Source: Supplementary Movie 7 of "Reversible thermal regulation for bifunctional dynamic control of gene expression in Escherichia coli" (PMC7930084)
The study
The authors build a temperature-controlled genetic switch in E. coli, based on the heat-sensitive repressor CI857 and the repressor PhlF, intended to turn one gene set on at lower and another at higher temperature, and test it in several uses.

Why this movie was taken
It is part of the tests of dynamic control of cell shape. E. coli JM109SGL carries constructs 145+221, in which the switch drives the cell skeleton gene mreB (low-temperature output) and the cell division gene ftsZ (high-temperature output) instead of fluorescent reporters. Seed cells were grown overnight at 33 °C, injected into chambers of a microfluidic chip and kept at 35 °C for 8 h in flowing fresh LB medium. Single bright-field view, 100× objective, no fluorescent marker. The printed clock runs from 0.00 to 8.07 hours; the stated image interval is 3 min in the supplement but 5 min in the methods. Scale bar 2 µm.

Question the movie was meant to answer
Do the shape and length of the cells change over time after the move from 33 to 35 °C, and if so, how and when?

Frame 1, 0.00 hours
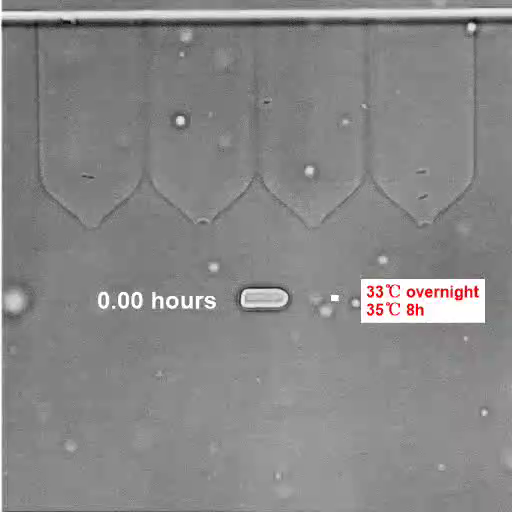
These E. coli cells carry a heat switch wired to the two machines that set bacterial shape. MreB filaments beneath the membrane guide side-wall synthesis, keeping the cell a rod as it lengthens. FtsZ assembles the mid-cell ring that recruits the division machinery and cuts the rod in two. Cell length therefore reflects the balance between elongation and division. The repressor CI857 loses function with heat and, working with PhlF, is designed to favour mreB at lower and ftsZ at higher temperature. From other work, excess MreB can block division and produce filaments, while modest extra FtsZ promotes division and large excess blocks it, so dosage matters. The step from 33 to 35 °C asks whether a small, probably partial, shift in CI857 activity can change shape while flowing LB sustains growth.

At the start, the chambers hold only a few scattered founders: one in the first, two near the tip of the fourth, and a much shorter one by a dividing wall. The clearest are straight rods, about 3 µm in the first chamber and 2.4 µm in the fourth against the scale bar, neither filamentous nor rounded, so the overnight state left no gross shape defect in them. They are probably still leaving the slow growth of overnight culture. Without a reporter, the movie shows shape but not MreB or FtsZ levels.

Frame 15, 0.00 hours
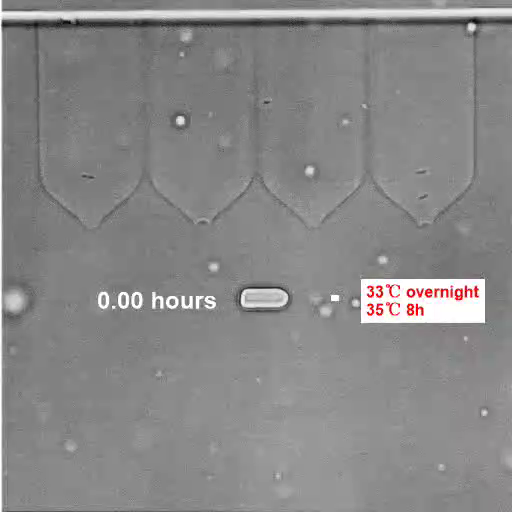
The founder cells have not changed: each keeps its length, tilt and place in its chamber, including the two rods near the tip of the fourth. The clock still reads 0.00 hours, so this is almost certainly the same moment held on screen, and the stillness cannot be read as a growth lag, a division block or a lack of motility. It serves only as the baseline, with short, straight rods that carry the proteins made at 33 °C. Any response to 35 °C has to come later, because CI857 must first lose some of its hold on its promoter, and new FtsZ must then build up while existing MreB is probably diluted mainly by growth and division.

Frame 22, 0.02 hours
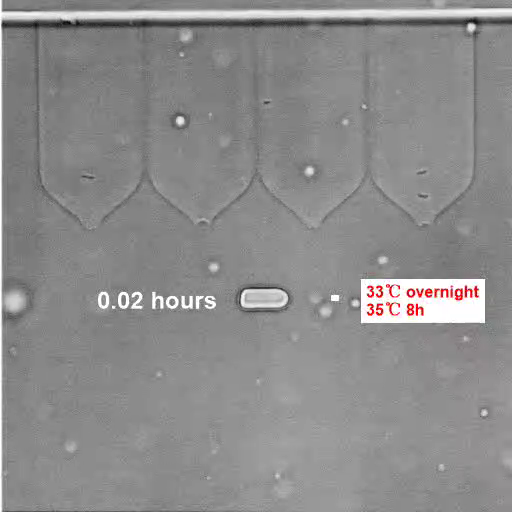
The cells have started to move but show no measurable growth: the lower founder near the tip of the fourth chamber swings to the opposite tilt almost in place, and the rod in the first chamber turns slightly, while they keep their lengths of about 2.4 and 3 µm. Pivoting without travel looks like thermal jostling or weak flow acting on a loosely held cell rather than swimming. A free rod this size would be expected to tumble through many angles within a minute, so the shallow chamber or contact with a surface is probably restraining it.

The unchanged length says nothing yet about the switch. At 0.02 hours, about a minute by the clock, even a rod doubling every 25 minutes would gain only about 3%, too little to resolve here. Some CI857 may already be losing its hold on DNA, but transcription, translation and build-up of FtsZ need longer, so shape still reflects proteins made at 33 °C.

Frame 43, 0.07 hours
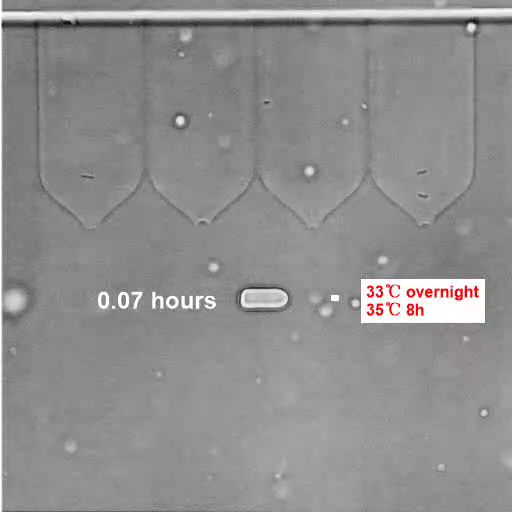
The founder cells show no visible growth, division or movement over these three minutes: the single rod in the first chamber and the pair near the tip of the fourth keep their length, tilt and position. This stillness strengthens the case that surface contact or the shallow chamber restrains them, and makes continuous thermal jostling a weaker explanation for the earlier pivot, which may instead have been a brief settling or flow disturbance.

Even a rod doubling every 25 minutes would gain only about 9% here, roughly a quarter of a micrometre and close to the limit of what can be seen, so slow recovery from overnight culture and modest growth both remain possible. If CI857 has begun to release its promoter, the first new ftsZ transcripts and proteins could already exist, but they would probably add little to the FtsZ pool already present. The rods' shape therefore still reflects their 33 °C history.

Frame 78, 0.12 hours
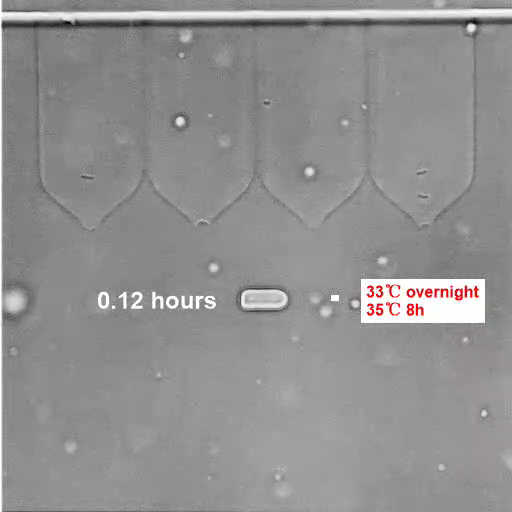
The founder cells show no division and at most a trace of growth: the first-chamber rod stays near 3 µm and the pair near the tip of the fourth near 2.5 µm, with the same tilt and place, which again fits cells held by a surface or the shallow chamber. The near-absence of growth now carries more weight. Over the 7 minutes since the start, a rod doubling every 25 minutes would gain about 22%, roughly 0.5 to 0.65 µm. These founders gain about 0.1 to 0.25 µm, and the one by the dividing wall nothing that can be measured.

The cells are therefore probably in lag or growing slowly. In other work, E. coli leaving overnight culture first rebuilds ribosomes and metabolism before reaching full growth rate in rich medium. Such a lag would also slow FtsZ synthesis and MreB dilution, even if CI857 has already loosened its hold on DNA. The nearly unchanged shape therefore does not show that the switch has failed at 35 °C.

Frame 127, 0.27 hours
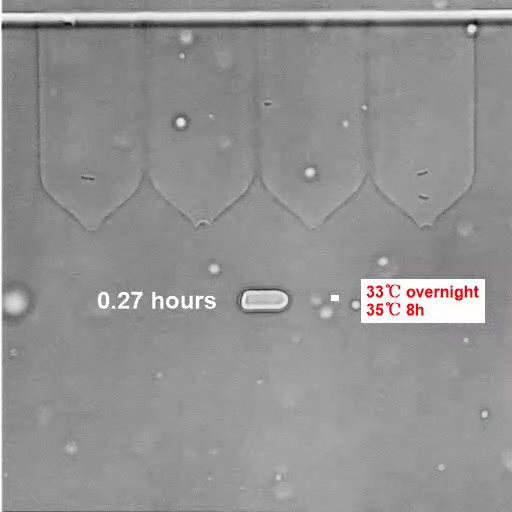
The founder cells have begun to elongate, but only slowly. None has divided, and all remain straight. The first-chamber rod has gone from about 3.1 to 3.5 µm and the pair near the tip of the fourth from about 2.4 to 2.6 or 2.7 µm, while the short founder by the dividing wall is unchanged. Three founders share the gain, which makes it more than edge blur.

In the 16 minutes since the start, a rod doubling every 25 minutes would be over 50% longer, which would be obvious. A gain of roughly 10% means an average doubling time nearer 100 minutes, so the cells are probably still rebuilding ribosomes after overnight culture. With so little growth, MreB made at 33 °C is barely diluted and new FtsZ can accumulate only slowly, so the absence of division cannot yet be blamed on the switch.

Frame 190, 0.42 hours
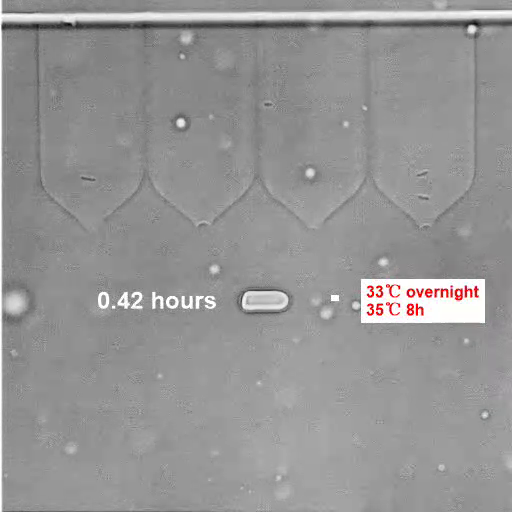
The founders keep elongating slowly, now all four of them. None has divided, and each keeps its place and straight rod form. The first-chamber rod has reached about 3.6 µm, the fourth-chamber pair 2.6 and 2.8 µm, and the founder by the dividing wall, which had not grown earlier, about 1.7 µm. That is 10 to 20% more than at the start.

A cell doubling every 25 minutes would by now have doubled its starting length or divided, so full-speed growth since loading is ruled out. Side-wall synthesis is restarting along the existing MreB-guided pattern, with width unchanged. Any ftsZ induction at 35 °C would probably still have little effect: cells this short may simply not have reached division size, so the absence of division needs no FtsZ shortage to explain it.

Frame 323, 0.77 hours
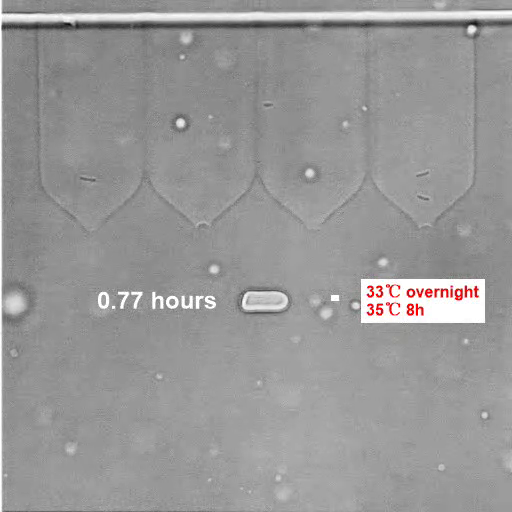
The founders are still elongating slowly, well short of full-speed growth. The first-chamber rod, both rods near the fourth chamber's tip and the short founder by the dividing wall have each gained roughly 10 to 15% since 0.42 hours, with the same narrow width. Against the start, all are about 25 to 40% longer, so this is real growth and common to all lineages.

A cell doubling every 25 minutes would have gained nearly 80% over these 21 minutes, whereas these gains fit a doubling time near two hours. An incomplete recovery from overnight culture is still the simplest explanation. None has divided, and no constriction can be made out, as expected if the rods have not yet reached division size. New side wall is being added without widening, so MreB-guided synthesis appears to work. MreB made at 33 °C is probably diluted by only about a quarter, and the switch's effect on length remains untested.

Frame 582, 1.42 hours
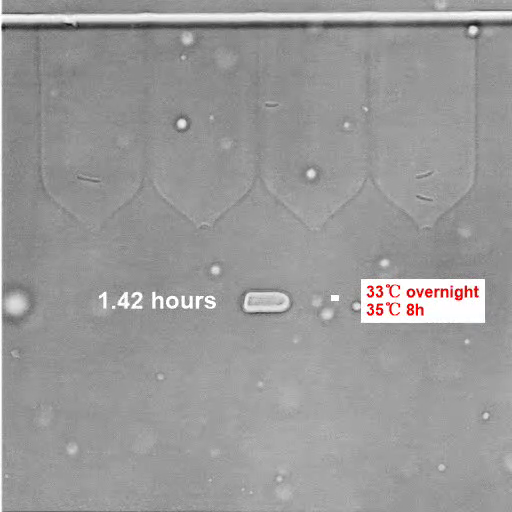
The founders now elongate clearly, and faster than in the first 0.8 hours. The first-chamber rod has lengthened by roughly half, to nearly 6 µm against the scale bar, the fourth-chamber pair by about 40%, to roughly 4.3 to 4.5 µm, and the founder by the dividing wall by half, to about 3 µm. All four fit a doubling time near 70 to 75 minutes on average, and the first-chamber rod is faster still toward the end, as expected if ribosomes are being rebuilt in fresh LB.

Width does not visibly change, so MreB-guided side-wall synthesis is working, and dilution of the proteins made at 33 °C has gathered pace. No cell has divided, and a constriction would be hard to resolve. The first rod is nearing the usual division length in rich medium. In other work, division lags growth after a nutrient upshift, so this delay need not reflect low FtsZ or excess MreB, though either could contribute.

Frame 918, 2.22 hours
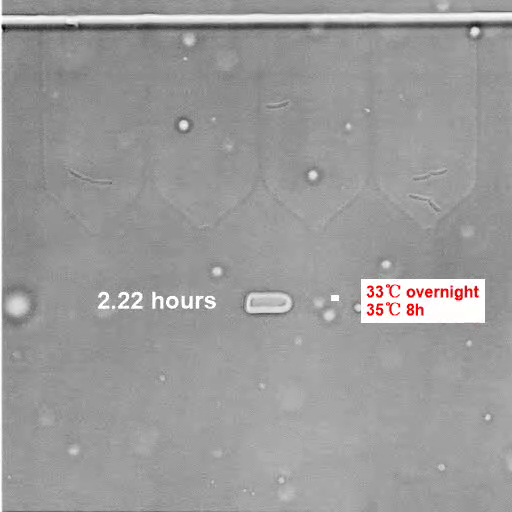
The fourth-chamber founders have divided or nearly done so, at lengths that suggest division had lagged behind growth. The upper rod shows a notch near its middle from about 2.0 hours, at roughly 7 µm, and the notch widens into a step as its halves slip out of line. The lower rod kinks sharply at mid-cell in the last few minutes, near 9 µm, as expected when daughters separate and pivot apart. Both rods roughly doubled in 48 minutes. Bright field cannot show when each septum closed, but near-central sites fit a working FtsZ ring.

The first-chamber rod reached about 11 µm and bends at its middle, without a clear break. The rod by the dividing wall, which is shorter because it started shorter, is near 5.5 µm and shows no break. Doubling times of about 50 minutes, with no obvious widening, mean MreB-guided elongation continues.

E. coli in LB usually divides at roughly 4 to 6 µm. Surplus MreB or scarce FtsZ inherited from 33 °C could explain the overshoot, but so could the division delay after a nutrient upshift. The next generation should help separate them.

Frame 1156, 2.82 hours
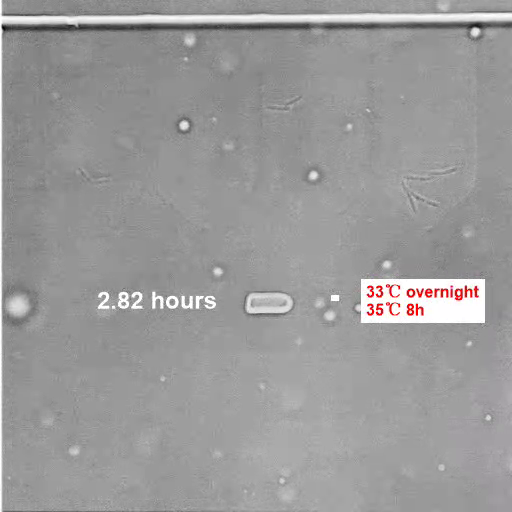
All the founder lineages now appear to divide, at unusually long lengths. In the fourth chamber, the lower founder's daughters swing into a V, with one pole set against its sister's side. This confirms separate cells, which have grown from about 4.5 to 7 or 8 µm in 36 minutes, a doubling time of 45 to 50 minutes. The wall founder, near 9 to 10 µm in total, breaks into two offset rods, so septation works there too.

The first-chamber chain reached roughly 17 µm by 2.72 hours. Six minutes later the central bend has stayed put, but each arm is about half as long. Rods do not shrink like this, so each arm had probably divided and its outer cell drifted away, although fading contrast could hide part of a cell.

FtsZ is therefore sufficient for division, but the fourth-chamber daughters still look long. Persistence into this generation weakens a purely transient upshift delay and suits excess MreB or limited FtsZ. Yet cells born long may need several generations to shorten.

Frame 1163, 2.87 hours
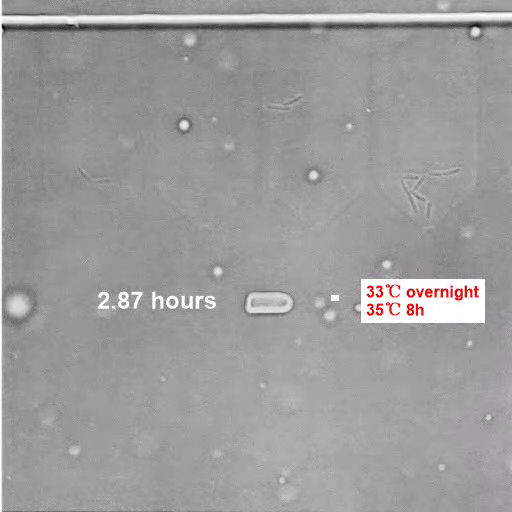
The fourth-chamber cells have completed a second round of division, so FtsZ-driven septation is now repeating. Within three minutes, one daughter of the lower founder snaps apart near its middle and its outer half swings sharply aside. In the upper lineage, the inner rod also splits and half of it pivots to a steep angle, while the outer rod shows a central gap. Such sudden swings probably mark the last shared wall being cut at septa built earlier, not constriction starting now.

The lower lineage repeats division after about 40 minutes, slightly faster than its estimated 45 to 50 minute doubling, so length can fall. These cells divide at roughly 7 to 8 µm instead of 9, giving newborns of about 3.5 to 4.5 µm. This modest shortening fits recovery from the upshift delay, rising FtsZ or diluting MreB. Not all divide together: the lower founder's other daughter, about 8 µm, shows no clear break, and the first-chamber and wall pairs barely change.

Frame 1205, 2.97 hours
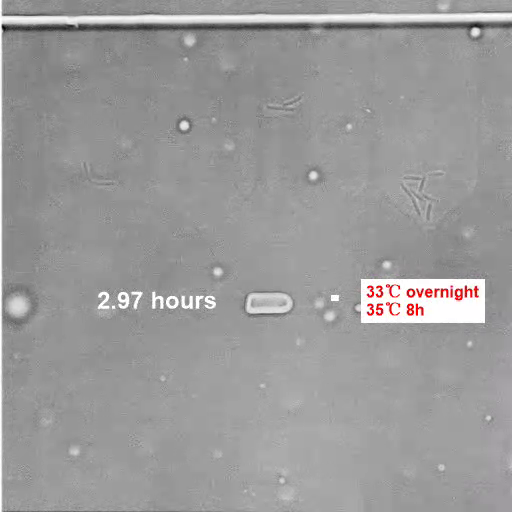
The outer rod of the upper lineage in the fourth chamber completes the division suggested earlier. At 2.92 hours its outer half tilts away from the inner half, and by 2.97 hours only the inner half, about 4 µm long, remains in place. At the same moment a rod of about the same length appears beside the lower founder's granddaughters, end to end with one of them. It is probably the missing daughter, swept there within three minutes, although an arrival from elsewhere is possible. So a cell can change neighbours abruptly once its last wall is cut, and position alone does not give its ancestry. The lower founder's unbroken long daughter now shows a mid-cell step, suggesting division at about 8 µm, but the gap is not clear.

The first-chamber pair shifts and one arm swings steeper, while the wall pair's rods slide further alongside each other. Both changes fit separated sisters pushed by growth or flow. Their apparent length changes exceed the roughly 10% expected in six minutes, so edge contrast probably contributes. Division thus works near 7.5 to 8 µm, but this brief interval cannot tell FtsZ accumulation from MreB dilution or recovery from the upshift.

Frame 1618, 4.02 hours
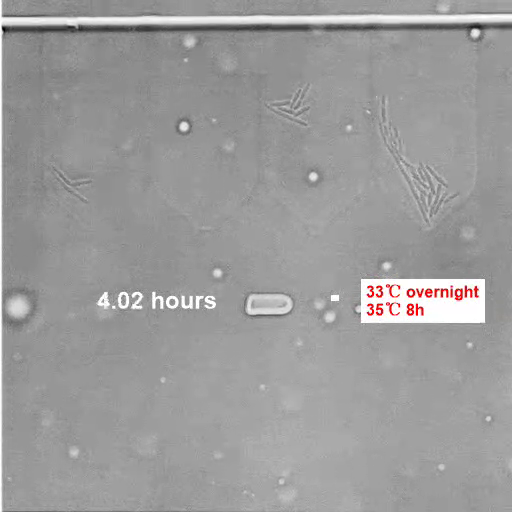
The lineages are now growing and dividing repeatedly, faster than at the first divisions. In the fourth chamber, about seven cells become roughly 20, and their summed length rises from about 35 to 115 µm in 63 minutes, a doubling time near 35 to 40 minutes. Rods there are mostly about 3 to 8 µm, against 7 to 9 µm at the first divisions, with no visible change in width. The wall lineage goes from two or three rods to about six, mostly 4 to 7 µm, but its outermost line, about 10 µm, shows no clear gap.

Shortening in most cells fits the upshift overshoot being worked off, and also rising FtsZ or diluting MreB at 35 °C. Several divisions were needed, as expected of any protein pool replaced mainly by growth. Bright field cannot separate these causes.

From about 3.5 hours, fourth-chamber cells line up along the side wall toward the open end, probably pushed by growth behind them and guided by the wall. The first-chamber lineage shows only about three cells, still up to 6 to 7 µm, so it has probably lost daughters, and shortening is uneven.

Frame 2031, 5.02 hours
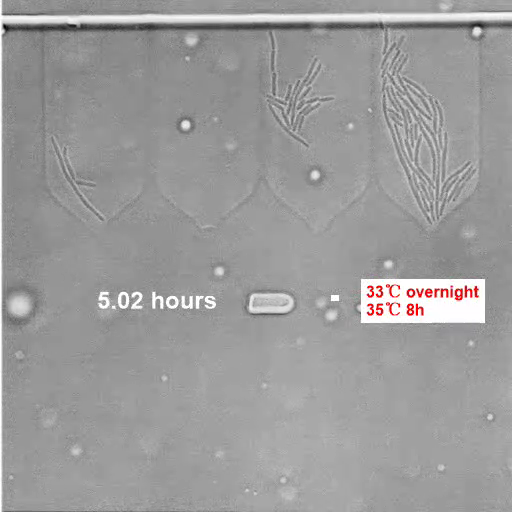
The lineages keep growing exponentially, and the shortening has stopped, with long undivided cells now among the short ones. In the fourth chamber, the summed cell length rises from about 115 to 350 µm or more in an hour, still doubling in about 35 to 40 minutes. Many rods there are 3 to 8 µm, with no visible widening, but some lines of 11 to 14 µm show no definite gap. In the wall lineage most rods are 4 to 6 µm, while the outermost has grown smoothly from about 10 to 14 µm and is probably a single cell. Elongation is therefore already escaping division in part of the population, and no extra shortening from FtsZ at 35 °C is visible.

In the first chamber, the chain extends from about 13 to 25 µm. Its faint gaps suggest end-to-end sisters rather than one filament, and from about 4.3 hours a second rod lies alongside its upper part.

Growth pressure and side contacts probably bow the fourth-chamber files around lens-shaped gaps and push cells to the chamber mouth by 4.87 hours. In the wall lineage, a separate rod appears near the mouth at about 4.85 hours and a second joins it end to end by 5.02 hours, too fast for growth, so cells must have slid or drifted in.

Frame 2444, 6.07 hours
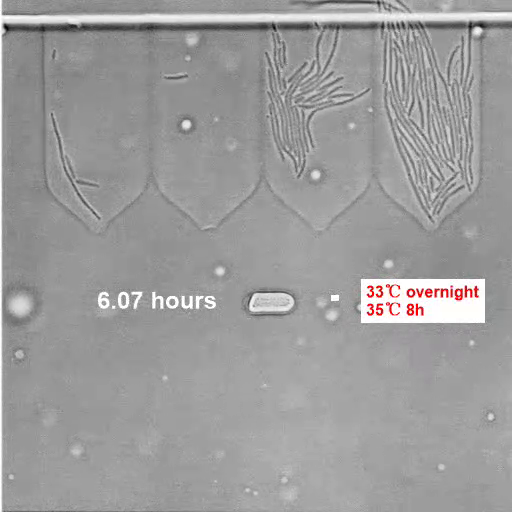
Elongation keeps pace but division no longer does in part of the third chamber. There, the visible length of the wall lineage goes from about 125 to 300 µm in 63 minutes, a doubling time near 50 minutes that is an underestimate if cells leave through the mouth. Short rods of 4 to 6 µm persist in the upper fan, but from about 5.5 hours lines of 10 to 15 µm run with few definite gaps, and by 6.07 hours the curved outer line is about 24 µm, with at most one or two possible septa. Their lower ends begin to bend. All stay narrow, so side-wall synthesis continues, and any extra FtsZ at 35 °C has neither shortened nor rounded them.

Growth pressure is now ordering the fourth-chamber crowd: the side fan straightens against the wall, lens-shaped gaps fill, and files push through the mouth. By 5.87 hours, cells beyond it trail sideways, probably in the medium flow. This loss makes counts there unreliable.

The first-chamber chain lengthens only from about 25 to 29 µm and then holds its ends in place, without a visible loss of end cells, so its growth has probably slowed to near nothing. The second chamber's rod, about 6 µm, must have drifted in.

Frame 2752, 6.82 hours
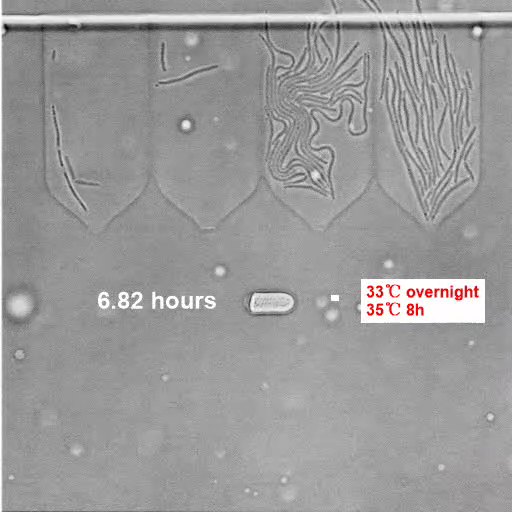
Elongation now far outpaces visible cell separation in much of the third chamber. The straight files turn serpentine from about 6.3 hours. Once their leading ends meet the dividing wall or slow near the tapered end, continued growth buckles them. The outermost file roughly doubles in contour and folds into a tight hook. Such smooth bends, with few kinks or gaps, suggest filaments rather than chains of short rods.

Two cells in the second chamber show that this fate is not shared. One rod grows from about 6 to 16 µm without a clear break. A neighbour that arrives between it and the mouth kinks at its middle at about 6.4 hours, near 8 µm, and divides; the outer daughter swings away and is gone within minutes. The division machinery is therefore still active in one cell while it fails to cut another a few micrometres away, so the cause probably differs from cell to cell.

Width stays narrow, so side-wall growth persists while division lags. FtsZ rising past its useful dose at 35 °C could do this, but so could excess MreB or a stress response.

The first chamber differs: gaps open along its chain, yet its side rods stay near 6 µm, strengthening the slower-growth explanation. The fourth chamber's crowd thins after 6.4 hours, probably as cells leave through its mouth.

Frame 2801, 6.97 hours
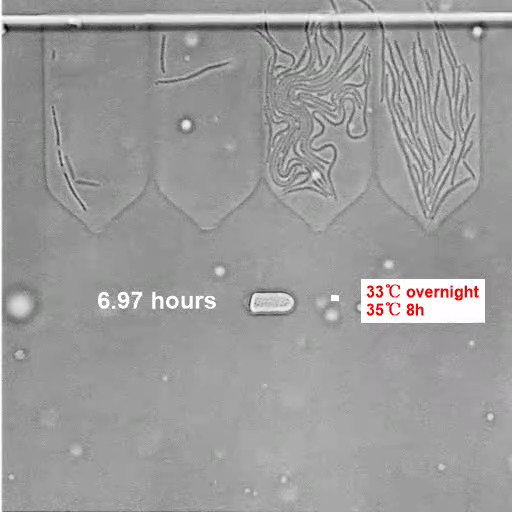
Elongation still outruns separation, and neighbouring lineages now differ sharply in growth. In the second chamber, the long rod extends from about 16 to 19 µm in nine minutes, a doubling time near 40 minutes, with no visible widening or clear division gap. The shorter rod beside it also lengthens, but its apparent jump from about 7 to 9.5 µm is too fast for growth alone and probably includes an edge-contrast effect.

The first-chamber rods barely change, although growth at that rate would add over 1 µm to the longest. Flowing LB supports fast growth next door, so a general lack of nutrients is unlikely; these cells are probably stressed or arrested.

In the third chamber, folds deepen modestly as confined files keep lengthening. The fourth chamber's crowd loosens near its mouth, probably because cells slide out, leaving many long, slender rods. Side-wall synthesis therefore continues where growth persists, but the images cannot distinguish excess FtsZ, excess MreB or stress as the cause of delayed division.

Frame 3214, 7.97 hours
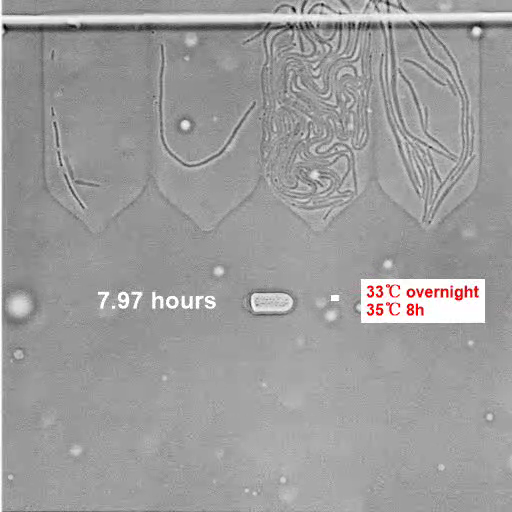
In most growing lineages elongation has all but escaped division, and filamentation is now overt. The second chamber's filament extends from about 18 to 57 µm in an hour, without visible widening or a clear division gap. It doubles in under 40 minutes until about 7.7 hours, and more slowly after that. By about 7.3 hours it has outgrown the chamber's width and bends, becoming a deep U. Its neighbour behaves differently: it reaches about 12 µm, notches at mid-cell by 7.1 hours and separates into two offset rods by 7.2 hours. Both leave view after 7.6 hours, probably through the mouth. Two cells in the same chamber, medium and temperature thus take opposite courses, which points to cell-to-cell differences, for example in inherited protein or plasmid dose.

The third chamber fills with tightly folded, narrow filaments that spill out. In the fourth, cells thin out mainly after 7.3 hours, again probably by escape, and many that remain are long and gently curved.

Such rapid growth weakens general stress as the cause there, and the absence of rounding argues against MreB loss. Onset after several generations suits a slowly shifting protein pool, with excess FtsZ or an MreB–FtsZ imbalance both possible. The first-chamber rods do not lengthen, confirming arrest, but a piece of about 2 µm comes away from the end of the uppermost one. An old septum may have parted there, or the cell may have shrunk from it.

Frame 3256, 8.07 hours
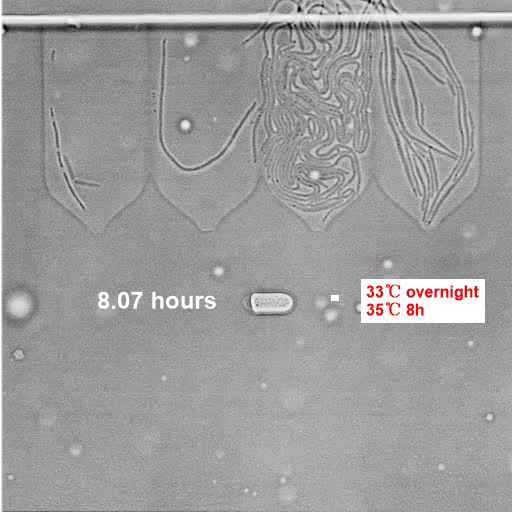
The filaments are still elongating without visible septation, so the division defect persists to the end of the 35 °C run. In six minutes the second chamber's U-shaped filament gains roughly 3 µm on about 57 µm. That is about half of what its earlier doubling time predicts and continues the slowing seen since about 7.7 hours, though the length estimate is rough. It stays narrow, with no clear division gap, so MreB-guided side-wall synthesis probably continues.

The third chamber's folds crowd harder against the dividing wall. A curved, slender cell, about 12 µm long, now lies on the second chamber's side of that wall. Growth pressure probably squeezed it past or under the wall, although drift from elsewhere is possible. The fourth chamber's long cells shift only slightly, and the first chamber's short rods remain static.

Overall, most growing lineages overshot in length, divided down to shorter rods, then escaped division again: long undivided cells appeared among short ones by about five hours and filaments prevailed after six. Such gradual onset fits slow protein accumulation or dilution, but without FtsZ or MreB reporters the cause remains open.

